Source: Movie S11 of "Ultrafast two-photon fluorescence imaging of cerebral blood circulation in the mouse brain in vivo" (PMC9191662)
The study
The authors add an ultrafast line-scanning module (FACED) to a two-photon microscope and film blood flow through a cranial window over the cortex of head-fixed, wild-type C57BL/6J mice, awake unless otherwise specified, to measure how blood cells move in vessels of different sizes and depths.

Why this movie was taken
It is one of several examples of flow mapping in vessels wide enough for many red cells side by side. It shows a large venous junction. A dextran-linked dye (FITC or Rhodamine B; which one is not stated here) labels the plasma, so plasma is bright and unlabelled red blood cells are dark. Right: raw two-photon image. Left: velocity map computed from the images by SIFT flow; colour gives speed in mm/s (colour bar), black arrows give direction and, by length, speed; values outside a hand-drawn vessel outline are set to zero. Single plane, 1,000 frames per second; printed clock 0.000 to 0.950 s. Stated field 100 µm × 140 µm; no scale bar. Depth is not stated.

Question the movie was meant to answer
What are the speed and direction of blood flow at each point in the junction and its branches, and do they change over time?

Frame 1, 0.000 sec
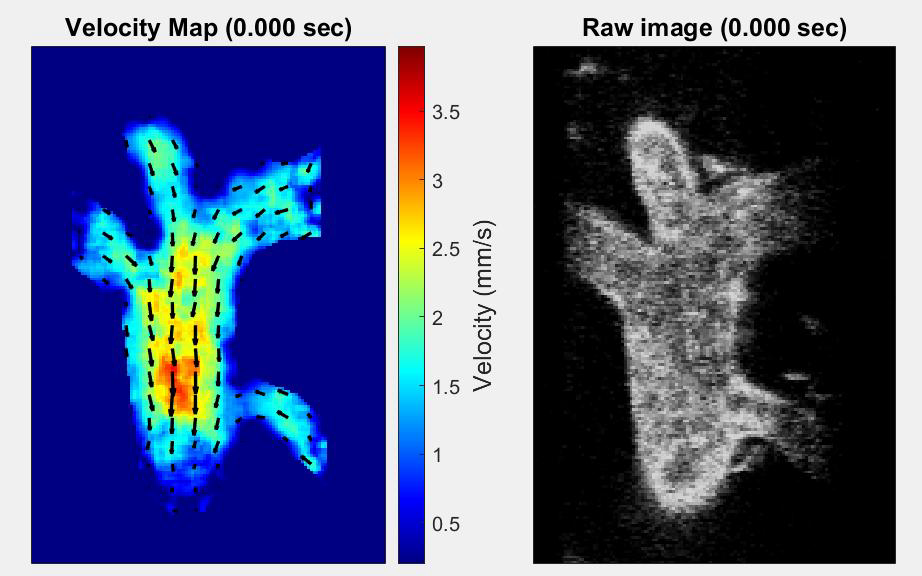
This is a cortical venous junction, where tributaries gather blood that has passed through the capillaries and merge it into one wider trunk heading back to the heart. Dextran-labelled plasma fills the lumen, and the unlabelled red cells give it a dark mottling, too densely packed here to pick out most cells singly. SIFT flow tracks that moving texture, so the map reports local, in-plane blood velocity. The experiment asks how speed and direction vary across the junction, and whether they change over about a second.

At time zero the junction is already draining steadily in one direction: three upstream tributaries, moving at roughly 1–2 mm/s, converge and turn into the trunk. The trunk, about 30 µm wide by the stated field, reaches 2.5–3.3 mm/s along its axis, probably because the merged flow has less total cross-section than its feeders. Speed falls toward the walls, as expected from drag there, although values below 1 mm/s at the very edge may partly come from the outline beyond which speed is set to zero. Brighter margins in places suggest a plasma layer poor in red cells. A smaller side branch also drains into the trunk further downstream, as a fourth tributary. The rounded trunk end probably marks the vessel leaving the focal plane; speeds mapped there are low and need checking against the moving cells.

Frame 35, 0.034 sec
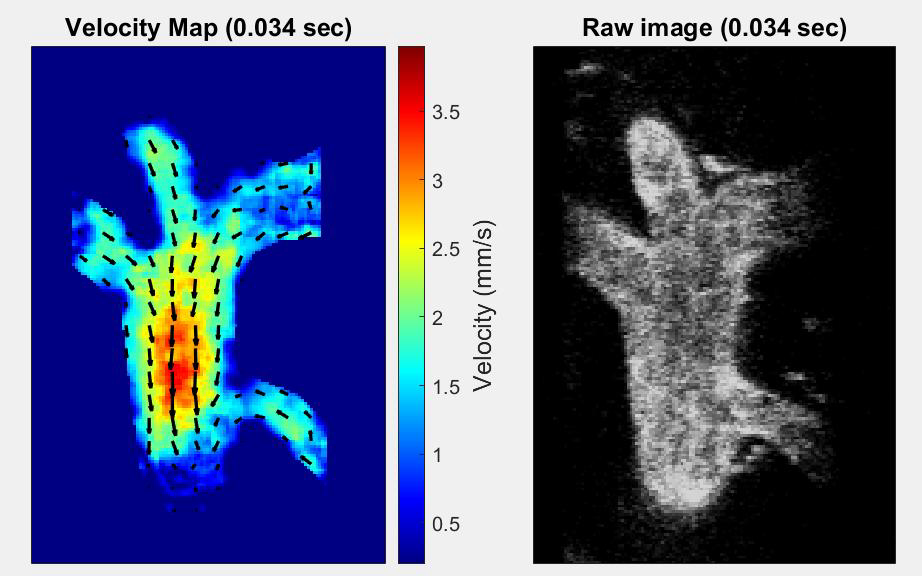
Flow through the junction is speeding up while the drainage pattern stays the same. Averaged along the trunk's axial core, speed rises from about 2.5 to 2.75 mm/s, and the fastest patch strengthens to roughly 3.5 mm/s and lengthens upstream toward the confluence. Near-wall blood stays slower. At about 3 mm/s, axial blood travels about 100 µm in 34 ms, so the core has been refilled with new cells, which explains why the red-cell mottling no longer matches.

The red-cell texture in the left tributary and side branch also gains about 0.2 mm/s, while the inner part of the broad right-hand tributary stays level. The vessel outline shows no obvious widening, so a larger driving pressure difference is more likely than a change in calibre. An awake mouse's heartbeat lasts roughly 0.1 s, so this could be part of a cardiac pulse, but one rise cannot show that.

Part of the right-hand tributary now reads below 1 mm/s, and so does the trunk end, yet the cell pattern moves through both at roughly 2 mm/s. Those low readings are probably failed mapping, not stalled blood.

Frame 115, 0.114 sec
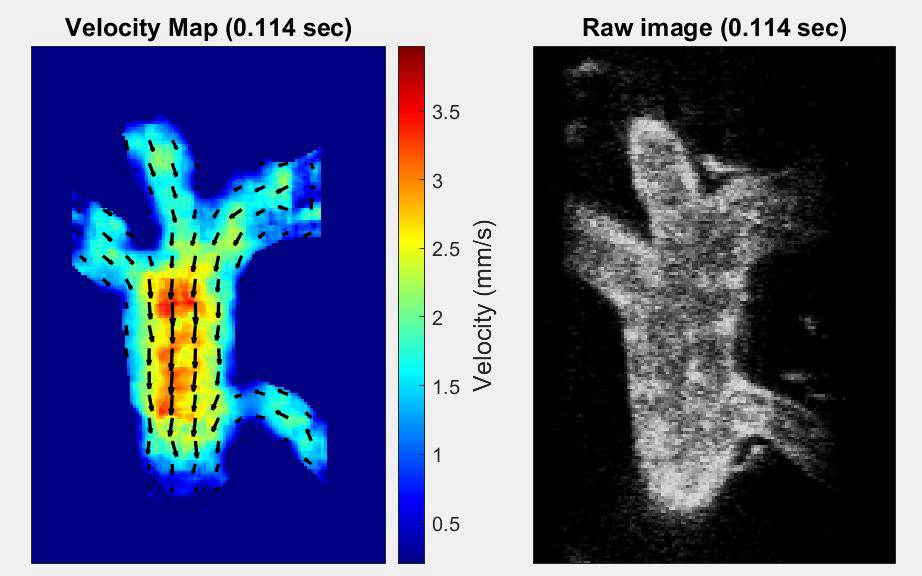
The junction keeps draining in the same direction, and the earlier rise in flow levels off and then eases slightly. Averaged along the core, trunk speed is nearly flat, reaching about 2.77 mm/s near 0.05 s and about 2.7 mm/s by 0.11 s. The red-cell texture in the upper tributary and side branch also slows, by about 0.15–0.2 mm/s. A small shared fall in driving pressure would explain this, though the left and right-hand tributaries barely change.

The fastest patch eases from about 3.5 to roughly 3–3.3 mm/s and moves upstream, so the fast flow forms a longer, more even core. Blood is nearly incompressible, so in a trunk of fairly constant width a pressure change should affect its whole length almost together. The wandering patch therefore probably reflects the texture being tracked, and the core average is the better guide to flow. The fluctuation is small, consistent with the damped pulsatility typical of veins.

Red cells are unevenly packed, leaving bright plasma pockets near the wall beside the side branch. Incomplete mixing of the merging streams or loose red-cell aggregation could explain them.

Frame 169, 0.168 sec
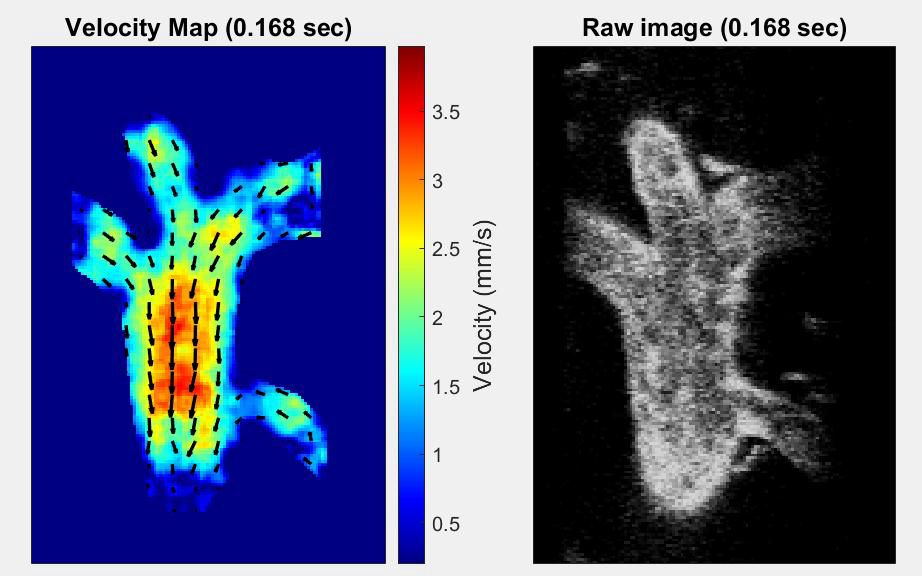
Flow is now strengthening through the whole junction. The trunk's core average climbs from about 2.7 to 2.95 mm/s, and its fastest parts again reach about 3.5 mm/s. Over the same interval the red-cell texture gains about 0.4 mm/s in the upper tributary, 0.3 mm/s in the side branch and 0.1 mm/s in the left tributary, while the right-hand stream quickens slightly near the confluence.

Separate vessels carrying different cells speed up together, which fits a larger driving pressure difference and restores the pressure-driven explanation I had questioned. The two trunk highs are roughly 0.13 s apart, plausible for a mouse heartbeat but too few to establish a rhythm. Near-zero values in the dim outer part of the right-hand tributary are failed mapping, since cells there cross at about 2 mm/s.

Brighter, cell-poor plasma lines the right wall below the confluence beside a darker, cell-rich core, as it has on average since time zero. At this size and speed viscosity dominates, so the merging streams probably run side by side with little mixing.

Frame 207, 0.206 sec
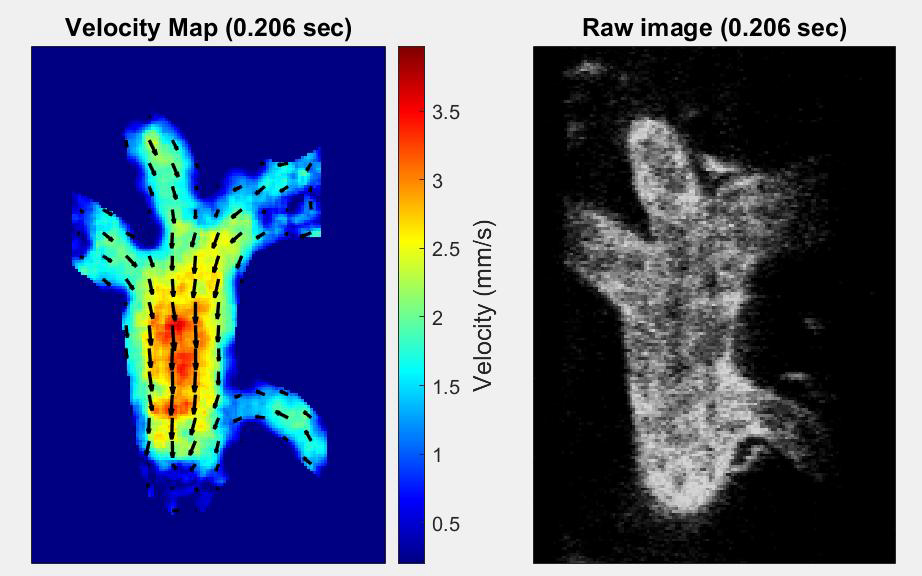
The rise in flow crests and begins to subside. The trunk's core average peaks near 2.95 mm/s at about 0.18–0.19 s and falls to about 2.85–2.9 mm/s by 0.206 s. The left tributary peaks and turns down with it, and the upper tributary is also slower by the end, each losing roughly 0.1–0.2 mm/s. The small fastest patches in the trunk narrow and shorten, leaving peaks of about 3.3–3.5 mm/s at mid-trunk.

A falling driving pressure explains a turn shared by the trunk and feeders, as inflow and outflow should change together in a vessel of fixed width. The map also shows fast flow moving from the upper and lower trunk toward mid-trunk. That redistribution is not the same as a change in total flow and probably reflects partly shifting red-cell texture. Directions and vessel outline stay unchanged, consistent with modest fluctuations on continuous venous flow.

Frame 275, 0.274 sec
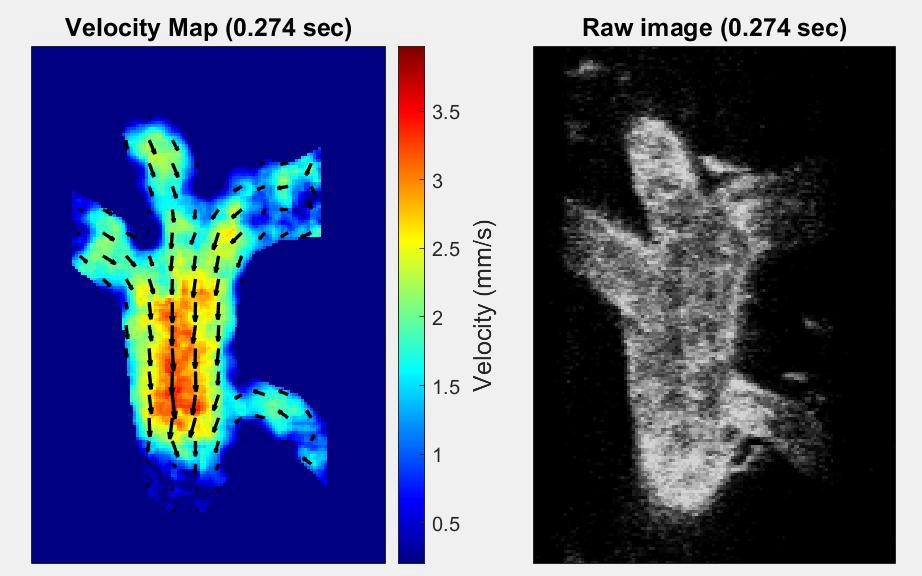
Flow dips through the junction and then recovers, with drainage direction unchanged. The trunk's core average reaches a low of about 2.65–2.7 mm/s near 0.24 s and climbs to about 2.85 mm/s by 0.274 s. The core's fastest patch breaks up around the low and re-forms as a long core of about 3–3.4 mm/s reaching the side-branch inlet.

The red-cell texture in the feeders dips and recovers as well: the upper, left and inner right-hand tributaries and the side branch all gain roughly 0.1–0.2 mm/s after about 0.235 s. A change shared by vessels that carry blood in different directions is best explained by driving pressure; brain motion would speed some branches while slowing others. The local peak still wanders slowly along the trunk, so its exact position probably reflects texture tracking.

Bright, cell-poor plasma lines the trunk wall just downstream of the right-hand tributary. Its cells are replaced many times while the lane stays, so it is probably sustained by the way the streams merge, supporting side-by-side flow with little mixing.

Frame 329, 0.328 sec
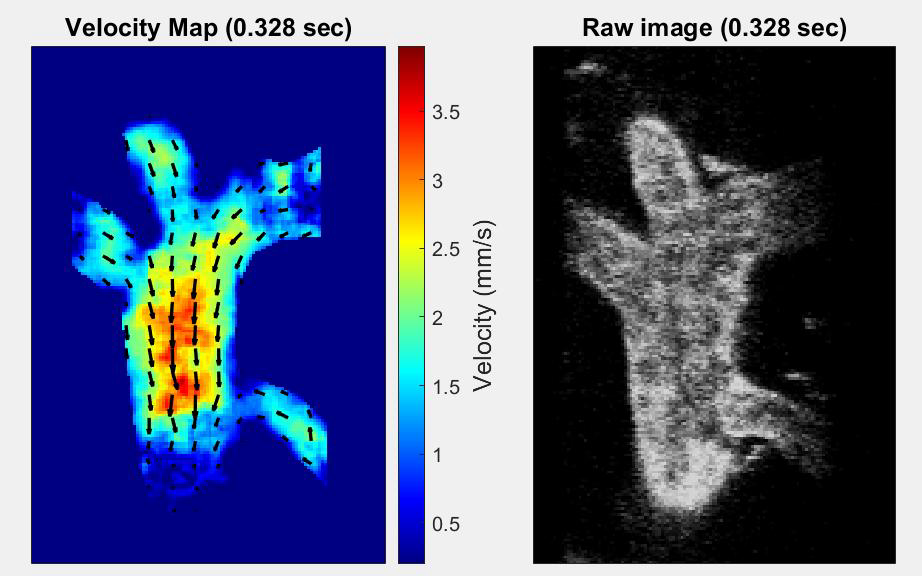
Flow crests again and begins to ease while drainage direction stays the same. The trunk's core average reaches about 2.95 mm/s near 0.29–0.30 s and is about 2.8–2.9 mm/s by 0.328 s. The upper and left tributaries and the side branch slow by about 0.1 mm/s from their own highs near 0.29 s, while the inner right-hand tributary stays comparatively fast at about 2 mm/s, feeding a continuous stream along that side of the confluence.

This crest follows the last, near 0.18 s, by about 0.11 s, and both were shared by trunk and feeders. A weak cardiac pulse is therefore a good candidate, although no heartbeat was recorded. In other awake, head-fixed mice, heart-rate fluctuations run at 7–13 Hz [PMC6893036], a period of about 0.08–0.14 s.

Past the side-branch inlet, mapped speed now falls from about 3 to below 1 mm/s within a short distance. The red-cell texture nevertheless passes the inlet at about 3 mm/s and crosses the trunk end at roughly 2 mm/s, so blood is not braking there. The map loses the blood near the end, where the vessel probably also starts to leave the focal plane.

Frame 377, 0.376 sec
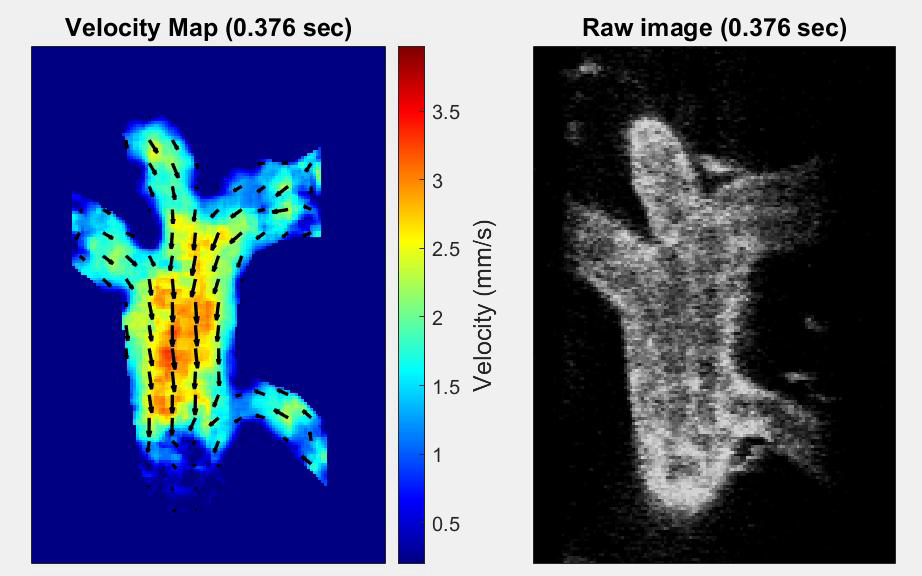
Flow falls to another low and starts to recover, with the same drainage direction. The trunk's core average drops to about 2.7–2.75 mm/s near 0.35 s, and its fastest parts ease from about 3.5 to roughly 3–3.2 mm/s. The red-cell texture in the upper, left and right-hand tributaries slows with it, reaching lows near 0.356 s and regaining about 0.1 mm/s or more by 0.376 s.

This low follows the one near 0.24 s by about 0.11–0.12 s, the same spacing as the last two crests, which strengthens the case for a cardiac pulse carried into the vein. The late quickening of the confluence to about 2.5–2.7 mm/s is part of this recovery.

The outer right-hand tributary now reads mostly 1–2 mm/s, directed toward the confluence, so its earlier near-zero patches were probably failed tracking rather than stalled blood. At the trunk end, darker red cells cross at roughly 2 mm/s inside a bright plasma-rich rim, although mapped speed stays below 1 mm/s. The map therefore understates flow there. A plasma rim is expected where the focal plane cuts close to the vessel wall.

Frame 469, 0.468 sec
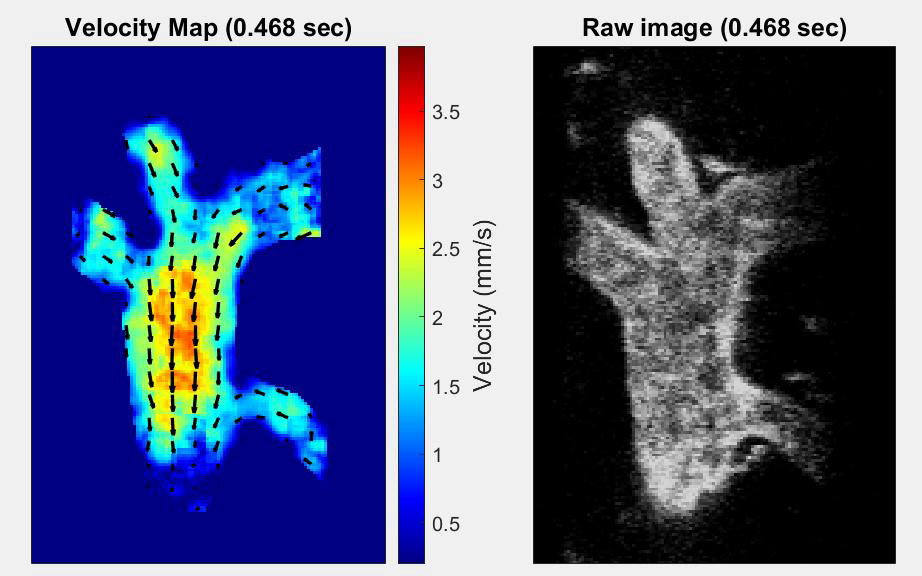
Flow makes its clearest rise and fall so far, while drainage direction and vessel outline stay unchanged. The trunk's core average climbs from about 2.8 to 3 mm/s near 0.41 s, then falls to about 2.7 mm/s by 0.468 s. The red-cell texture in the feeders peaks at the same time, with the left and upper tributaries touching about 2.1 mm/s, and then slows with the trunk to about 1.9 mm/s.

This crest follows those near 0.18 and 0.29 s at intervals of roughly 0.11–0.12 s, equivalent to about 500–550 beats per minute and plausible for a mouse. The shared timing and regular spacing now favour a weak cardiac pulse, though no heartbeat was recorded. The map also shows the lower trunk dropping to about 2.3–2.4 mm/s at 0.43–0.45 s, but cells there still move at about 2.9 mm/s, so that drop is a mapping loss.

The cell-poor plasma lane along the right trunk wall is interrupted for a few milliseconds at a time, probably as red cells pass through it. The trunk end stays plasma-rich, and cells cross it at about 2 mm/s despite the low mapped speed.

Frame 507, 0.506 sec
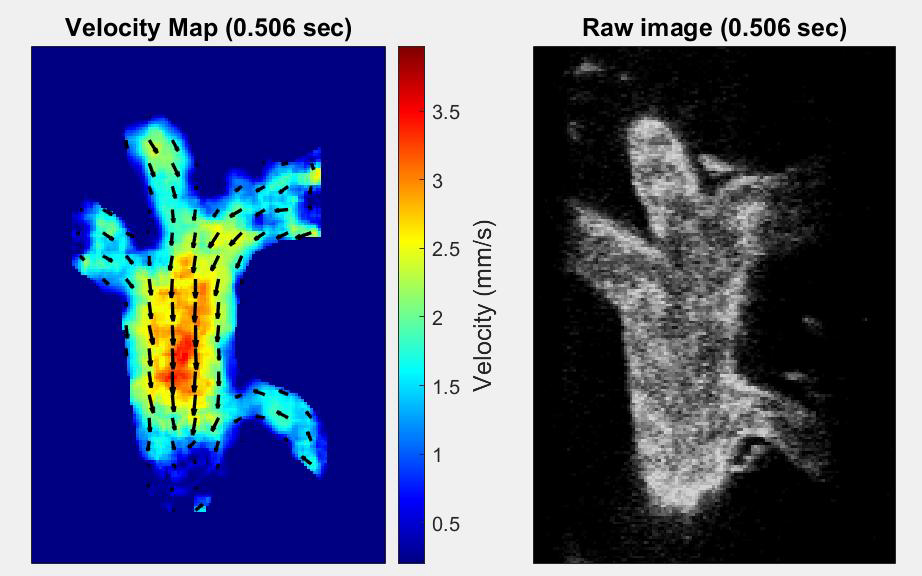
Flow is recovering from a low near 0.475 s, with drainage direction and vessel outline unchanged. The trunk's core average rises from about 2.7 to 2.8–2.95 mm/s, its fastest parts reaching roughly 3.3–3.5 mm/s. The right-hand side of the confluence quickens from mostly 2 to about 2.3–2.6 mm/s, and the red-cell texture in the upper, left and inner right-hand tributaries gains about 0.2 mm/s. Only the side branch shows little change.

A gain shared by the three main feeders suits a larger driving pressure. This low follows the one near 0.355 s by about 0.12 s, as a steady pulse should. If that rhythm holds, flow should crest near 0.52–0.53 s.

Cell-poor plasma now also appears along the left wall, where one patch seems to pass from the left tributary into the trunk, about 10 µm in 6 ms. That pace fits slow near-wall flow and supports side-by-side streams.

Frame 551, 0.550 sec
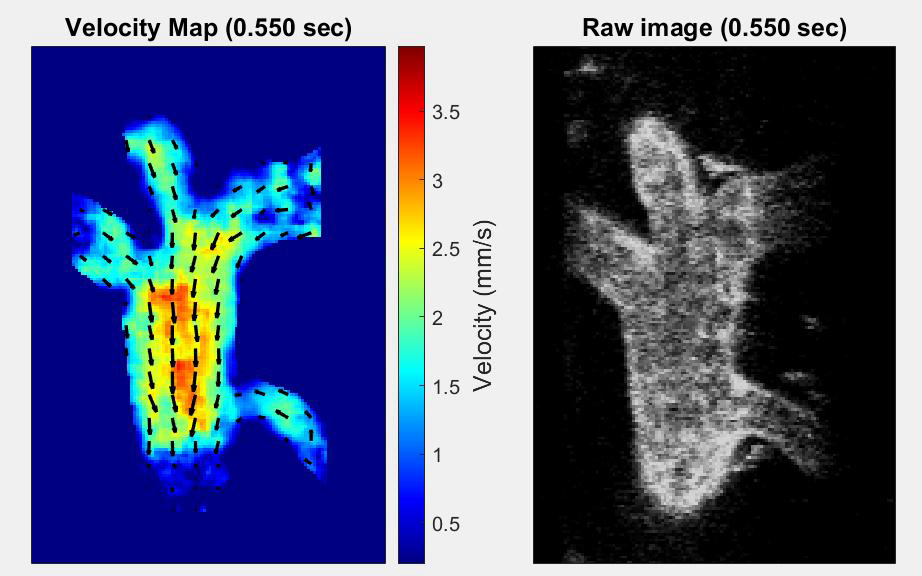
Flow crests and then eases throughout the junction, with drainage direction and vessel outline unchanged. The trunk's core average peaks near 2.9–3 mm/s at about 0.522 s and falls to about 2.7–2.85 mm/s by 0.550 s, when the long fast core breaks into patches of about 3.2–3.4 mm/s. The red-cell texture in the upper, left and inner right-hand tributaries peaks at about the same moment and then slows by 0.15–0.25 mm/s, although the map alone shows little of this.

The crest comes about 0.11 s after the one near 0.41 s, as the rhythm predicted. With four such crests spaced by about 0.11–0.12 s, a cardiac pulse is the most likely cause, pending a recorded heartbeat. Part of the local peak reappears upstream, against the flow, so it is not a clump of cells carried along and probably reflects tracking.

Along the right wall, cell-poor plasma now surrounds dark gaps about the size of red cells, so sparse cells probably travel within that lane while the core stays densely packed.

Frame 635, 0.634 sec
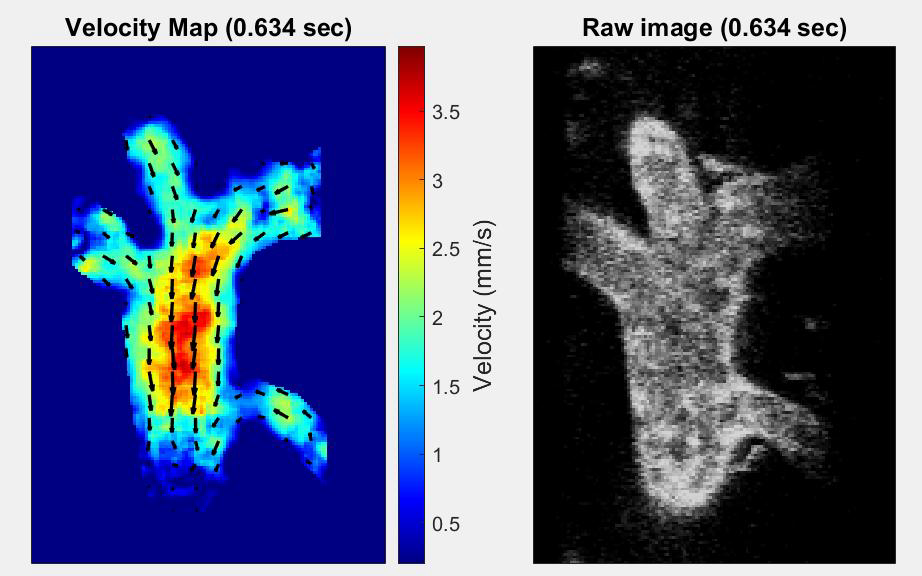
Flow passes through a low and then strengthens across the junction, with drainage direction and vessel outline unchanged. The trunk's core average is lowest, about 2.7–2.75 mm/s, around 0.565–0.58 s and reaches about 3 mm/s by 0.62–0.634 s. The red-cell texture in the left tributary and the side branch gains 0.2–0.4 mm/s, and the upper tributary crests near 0.62 s. The right-hand tributary accelerates most, its stream through the confluence reaching about 3–3.2 mm/s, the fastest there so far.

This low and the new crest arrive about 0.1–0.11 s after the previous ones, so the pulse continues, with the right-hand tributary adding an unusually large share. The map makes the lower trunk slow while the upper trunk quickens, but cells in both move at about 3 mm/s, so that contrast is a tracking fault.

Thin plasma-rich streaks are visible inside the lumen, including one continuing from the fork between the left and upper tributaries. It lies where a faint bright seam persists on average, probably marking the boundary between unmixed streams.

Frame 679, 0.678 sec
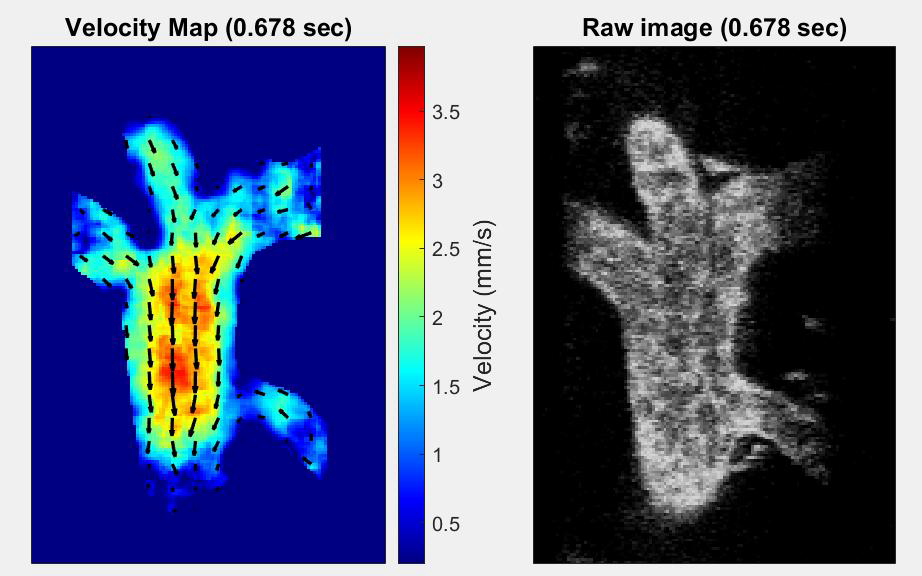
Flow into the junction is now subsiding from its crest, while drainage direction and vessel outline stay unchanged. The right-hand tributary's stream through the confluence holds about 3.3 mm/s until 0.648 s, then fades to about 2.5–2.8 mm/s by 0.678 s. The trunk's core average eases from about 3 to 2.85 mm/s. The red-cell texture in the left tributary, side branch and inner right-hand tributary slows by roughly 0.2–0.3 mm/s, and the upper tributary by about 0.1 mm/s.

The slowdown is shared by every branch, so a falling driving pressure is its likely cause, and it comes when the roughly 0.115 s rhythm calls for a decline. Mapped patches below 1 mm/s in the outer left tributary and side branch exaggerate it, since cells there still move at about 1.7–1.9 mm/s.

A thin dark streak runs from the fork between the upper and right-hand tributaries into the trunk. A faint line stays at this place on average, so it may be a stable cell-rich stream beside the seam, though its straightness could also reflect uneven scanning.

